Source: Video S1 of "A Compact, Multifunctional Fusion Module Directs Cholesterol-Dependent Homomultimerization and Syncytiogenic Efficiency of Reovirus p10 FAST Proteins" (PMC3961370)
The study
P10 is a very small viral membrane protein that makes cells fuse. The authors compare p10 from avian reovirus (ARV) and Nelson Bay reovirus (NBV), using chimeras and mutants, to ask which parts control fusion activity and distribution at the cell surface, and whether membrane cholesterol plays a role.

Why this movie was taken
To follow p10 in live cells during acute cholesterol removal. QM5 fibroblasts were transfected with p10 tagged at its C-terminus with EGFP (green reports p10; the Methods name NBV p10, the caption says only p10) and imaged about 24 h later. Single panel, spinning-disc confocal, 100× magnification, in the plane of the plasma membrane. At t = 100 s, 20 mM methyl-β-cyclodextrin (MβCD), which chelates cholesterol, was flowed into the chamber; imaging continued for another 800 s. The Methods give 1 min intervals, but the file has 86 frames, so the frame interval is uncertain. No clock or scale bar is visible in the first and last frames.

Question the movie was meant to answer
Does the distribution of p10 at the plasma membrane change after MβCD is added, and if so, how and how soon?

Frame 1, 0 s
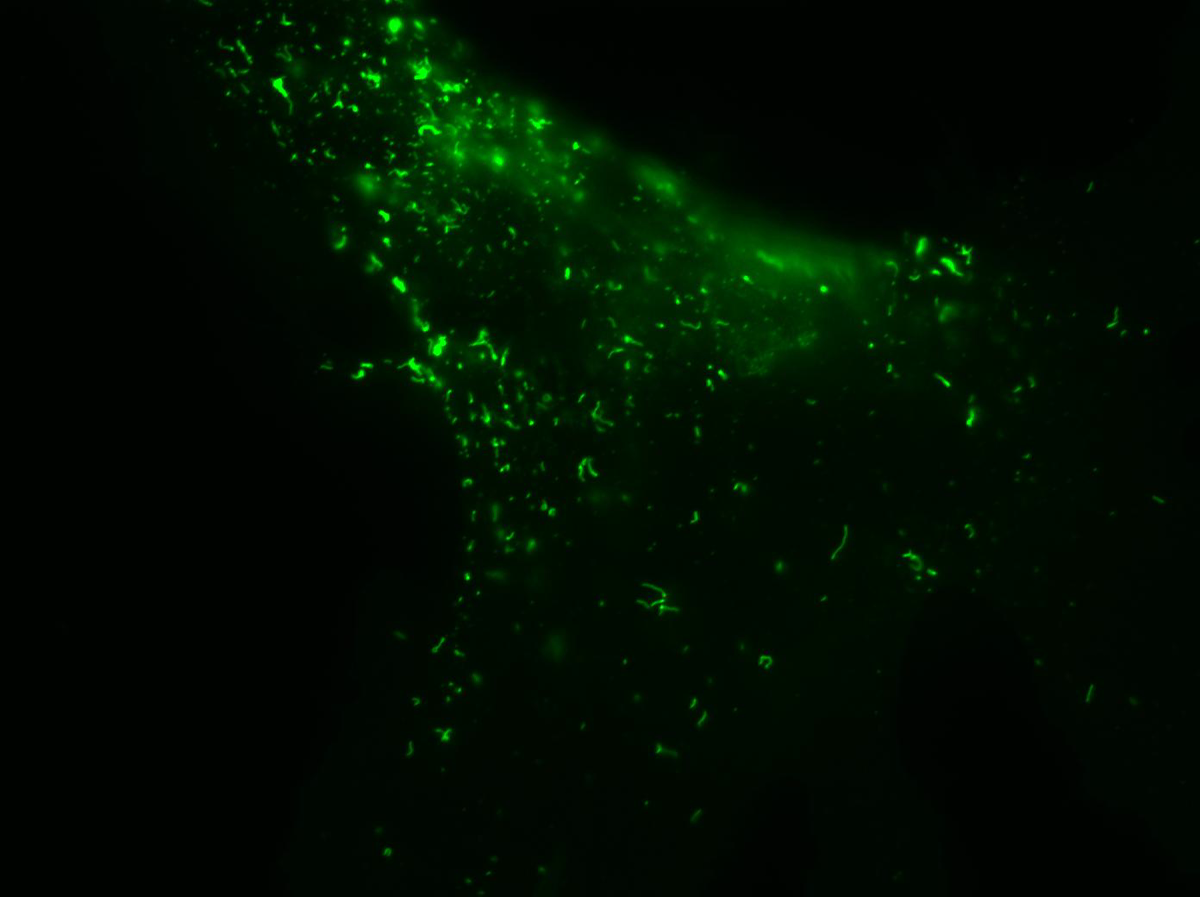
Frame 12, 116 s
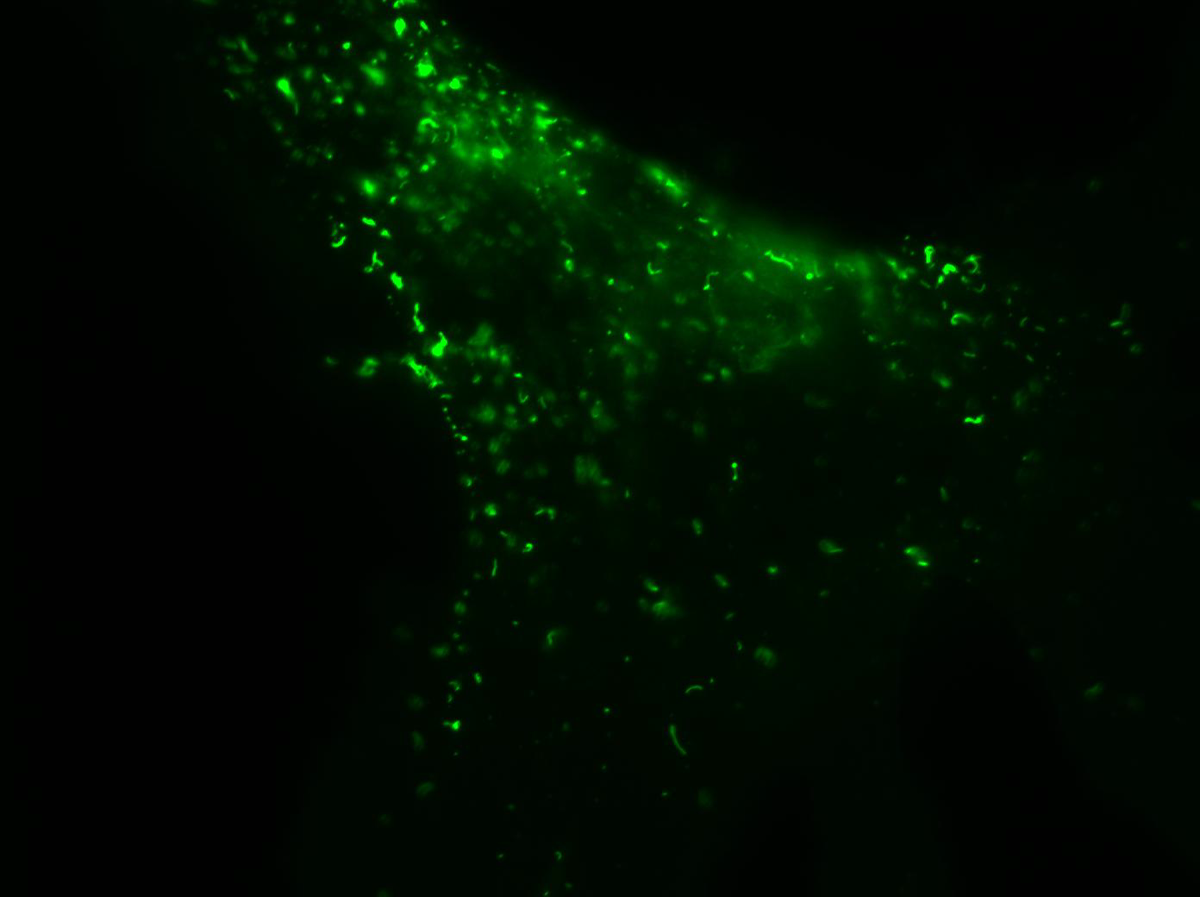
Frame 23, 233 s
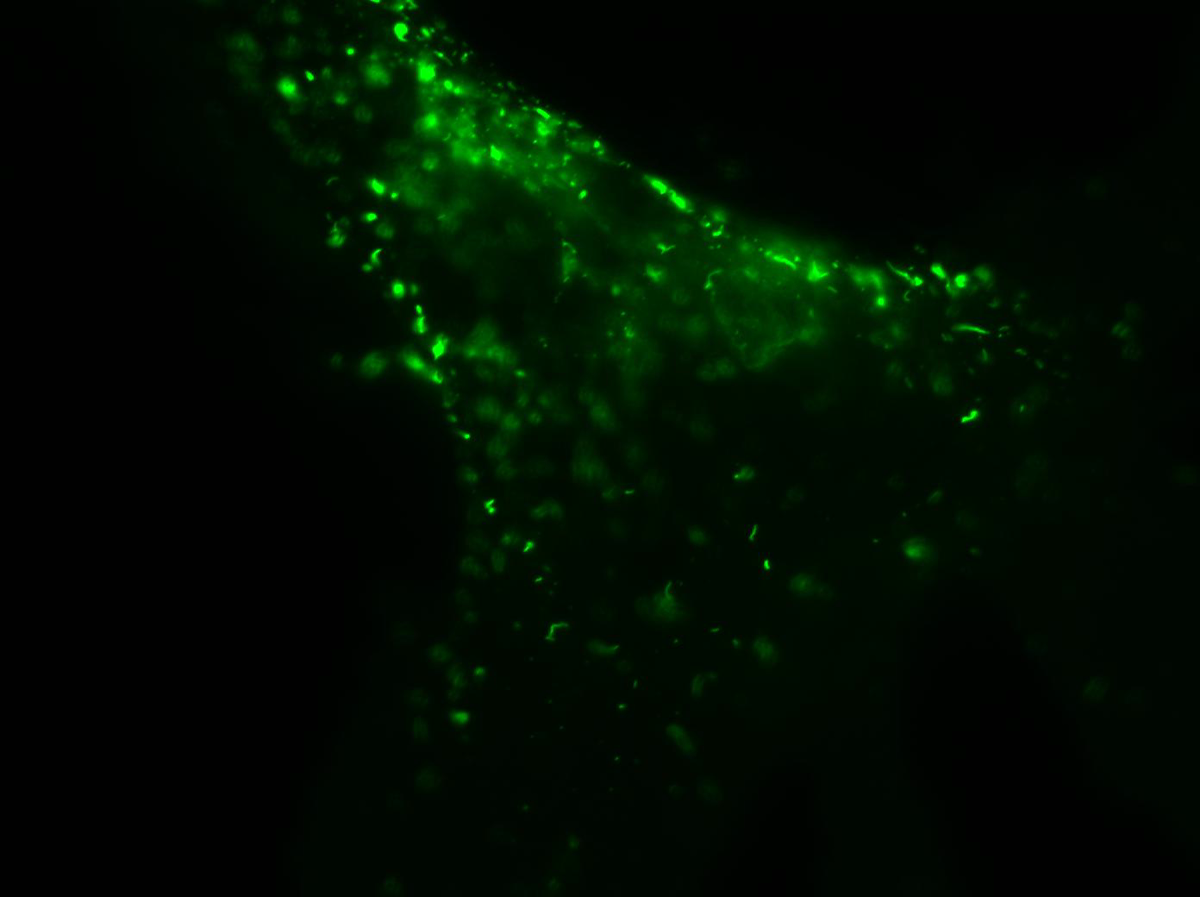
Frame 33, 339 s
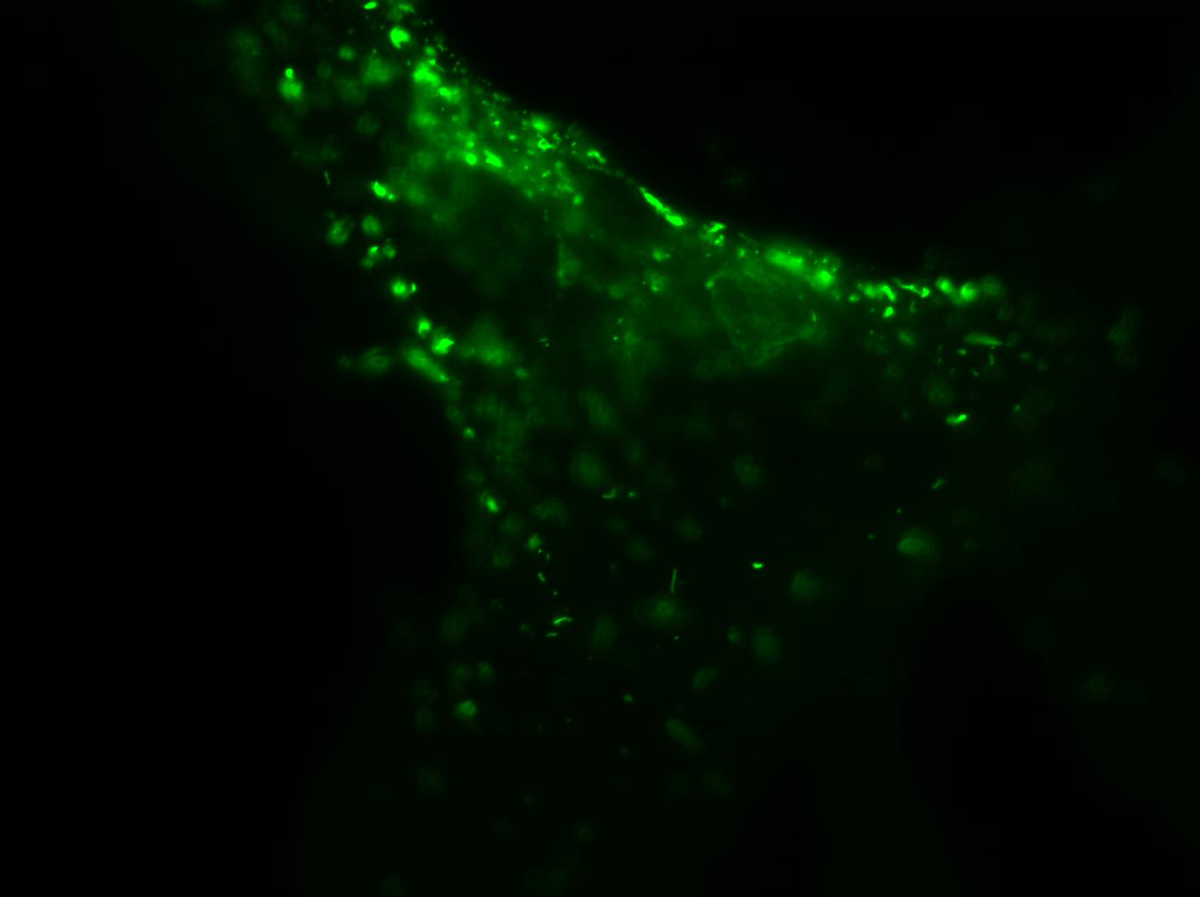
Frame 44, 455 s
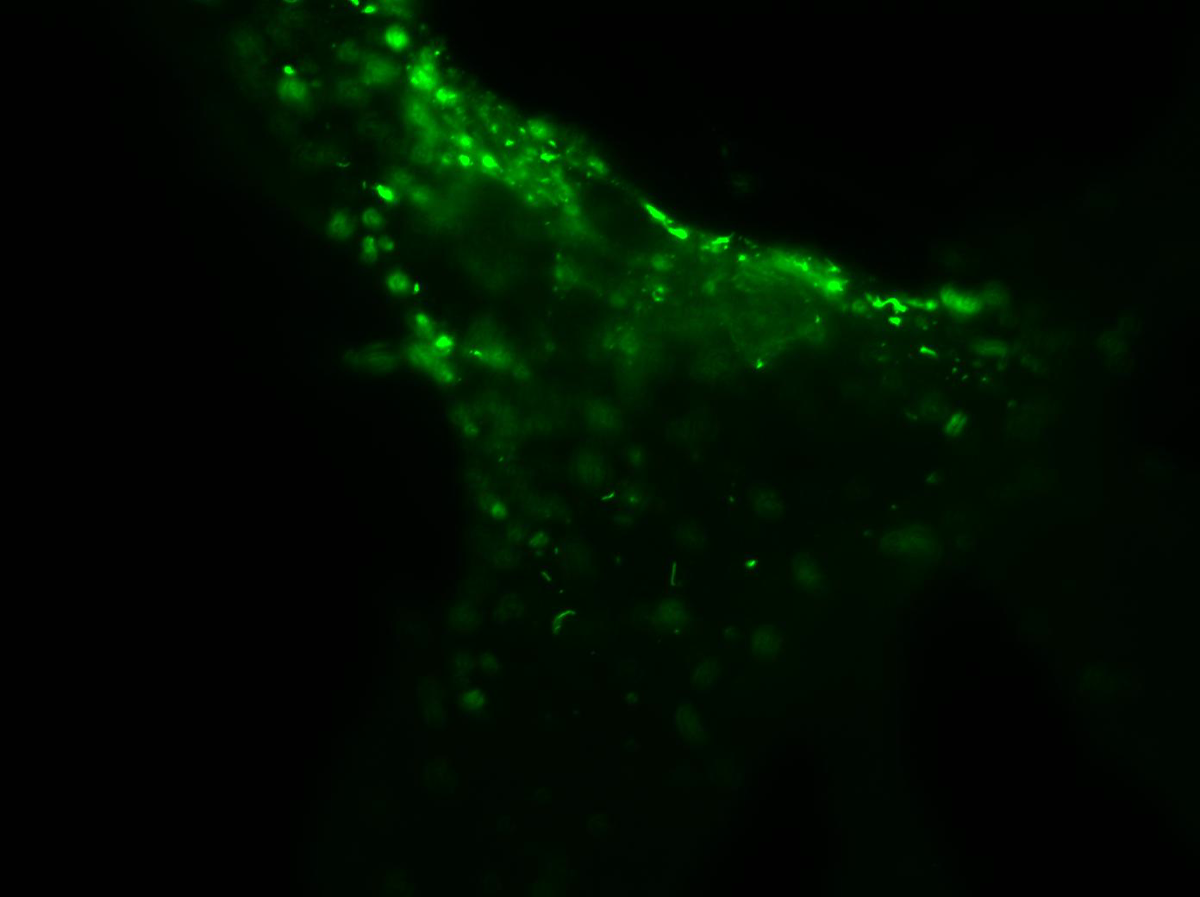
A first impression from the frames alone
Surviving p10 rods move much less after about 250-300 s. Up to about 220 s, rods on the flat surface curl, swing and relocate over tens of seconds, both before the nominal addition and just after it. From about 254 s, one straight rod keeps nearly the same orientation and place, with only a slow creep, until past 800 s. The neighbouring hooked or forked rod also changes shape only locally. This slowdown begins minutes after the nominal addition and was not raised in the notes. Inference: cholesterol loss may stiffen or anchor p10-rich tubules or clusters, for example through higher membrane tension or tighter membrane-cortex attachment. Alternatively, only immobile rods stay in focus long enough to be followed, so survivor bias is a serious rival. If real, cholesterol would control the mobility of p10 assemblies as well as their number.

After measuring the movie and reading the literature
Apparent slowing of p10 rods follows focus change
In the one cell filmed, the few p10 rods still in sharp focus after the cholesterol-removing drug move less, but p10 objects that have gone out of focus keep moving about as before, so the apparent freeze mostly reflects which objects the microscope still shows sharply.

What cannot be tested comes first: there is one cell, one movie, no buffer-only control and no z-stack, so no cause can be assigned to cholesterol.

The first reader saw p10-rich rods curl and swing early, then a straight and a hooked rod stay almost still after about 250 s, and proposed that cholesterol loss stiffens or anchors them.

For rods in sharp focus the description holds. Drift-corrected steps fall from about 1.3-1.7 to 0.6 px per frame. But only four or five rods support each late window, against seventeen early, and four of those seventeen were already as still. One long rod kept its place and angle from about frame 8, across the drug addition, to frame 29.

Focus changes throughout. Contrast begins to fall at about 85-95 s, at or just before the nominal addition. Of 34 objects followed, 19 blurred, 5 sharpened and 10 stayed alike. The long rod kept its length while its width tripled. The hooked rod was a blur until about frame 9, and the straight one emerged at frame 23 from a blurring cluster, so neither was clearly seen in the early period with which it was compared.

If p10 objects in general had frozen, blurred ones should be slow too. Late blurred objects (n=43, rods and dots together) move 3.7 px in 42 s, late sharp ones (n=19) 2.5 px, early sharp ones (n=40) 3.5 px. The same objects followed from sharp to blurred did not slow (8 of 18 slower, p=0.70), and removing smooth cell flow left the pattern in place. A static image with noise gives at most 1.2 px.

One result points the other way: of 15 objects sharp in both periods, 10 slowed (p=0.083), or 12 after flow removal (p=0.064). A real slowing limited to one plane therefore stays possible. Nor did early mobility predict loss from tracking, so plain survivor bias is not demonstrated. I put changing focus and sampling at about 70%. That the still rods sit on the dish side is inference.

The paper cites this movie only for a punctate-to-diffuse change; Figures 4D and S2B (fixed cells) and 8B (FRET) support cholesterol-dependent clustering separately. Figures 5 and S1 are unrelated to movement. The nearest known result is slower Panx1 diffusion after MβCD; other work shows more free receptors. A z-stack with a buffer-only flow control would settle it. Caution worth keeping: part of the "loss of puncta" in this movie is defocus.

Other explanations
1) Cholesterol loss stiffens or anchors p10 rods generally (first reader): about 10%. For: in-focus rods slow; 10-12 of 15 objects sharp in both periods slow (p=0.06-0.08); the hook goes 1.65 -> 1.19 -> 0.41 -> 0.75 px, though it was defocused in its first window; MβCD slows some membrane molecules. Against: 8 of 18 sharp-to-blurred objects slower, i.e. no net slowing; late blurred objects keep early-like motion; only 4-5 late rods per window. Needed and unavailable: buffer-only flow, cholesterol-loaded MβCD, z-stack.

2) Real slowing restricted to objects in one plane or on one surface: about 15%. For: the sharp-to-sharp trend and the late sharp vs blurred difference. Against: confounded with focus and with better localisation of sharp objects.

3) Plain survivor bias (mobile rods leave the plane): contributor, perhaps 15%, not exclusive. For: a rod at f18-26 swings out of focus, leaving one sharp tip. Against: early step does not predict last tracked frame.

4) Cooling, flow or light damage slowing everything: about 5%. Against: the same blurred-object result.

5) Drift or cell deformation giving blurred objects false motion: small; the result holds after affine removal, but non-affine local deformation is not excluded.

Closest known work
Nearest: PMC9600160 (opened). MβCD cut FRAP recovery of Panx1-GFP from 55% to 28% at 1 min, reversed by repletion. Same: a tagged membrane protein becomes less mobile after MβCD. Differs: molecular diffusion, not swinging of large rods. What would be left as new is slowed movement of p10-rich rods, and that is not established here.
PMC4265843 (opened): partial cholesterol depletion lowered Cy3-DOPE diffusion from 0.32 to 0.21 µm²/s. Same direction, single lipids.
PMC4074099 (opened): cyclodextrin raised the freely moving AChR fraction from 16% to 22-33%, though short-range D narrowed to low values.
PMC6086833 (opened): depletion shortened AChR nanocluster lifetime and size, with diffusivity little changed.
PMC3961370 (source, opened): dispersal only.
Searches on FAST proteins, microvilli, filopodia and tubules returned no slowed p10 rods in titles or abstracts.

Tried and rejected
- First sharp/blurred split (gradient over peak) put nearly every object in "sharp"; discarded. The replacement ratio falls 0.62 -> 0.14 on a rod seen to defocus.
- Moment tracker latched onto neighbouring blobs for the straight and hooked rods; those numbers not used.
- "Track 25" joins the early cluster to the late straight rod, so its 2.66 -> 0.62 px is not within-object evidence. Long paired tracks in a check may contain similar identity swaps.
- Frame difference falling 1.34 -> 0.6: contrast loss alone would do that.
- Orientation of the long rod after f40: too round to read.
- Compact in-focus objects alone: 1.66, 1.15, 1.04, 0.94, 1.37 px, a dip and partial return; n=9 late, not interpreted.
- Thresholds for sharp and blurred were set from this movie's own percentiles, so the p values are exploratory.

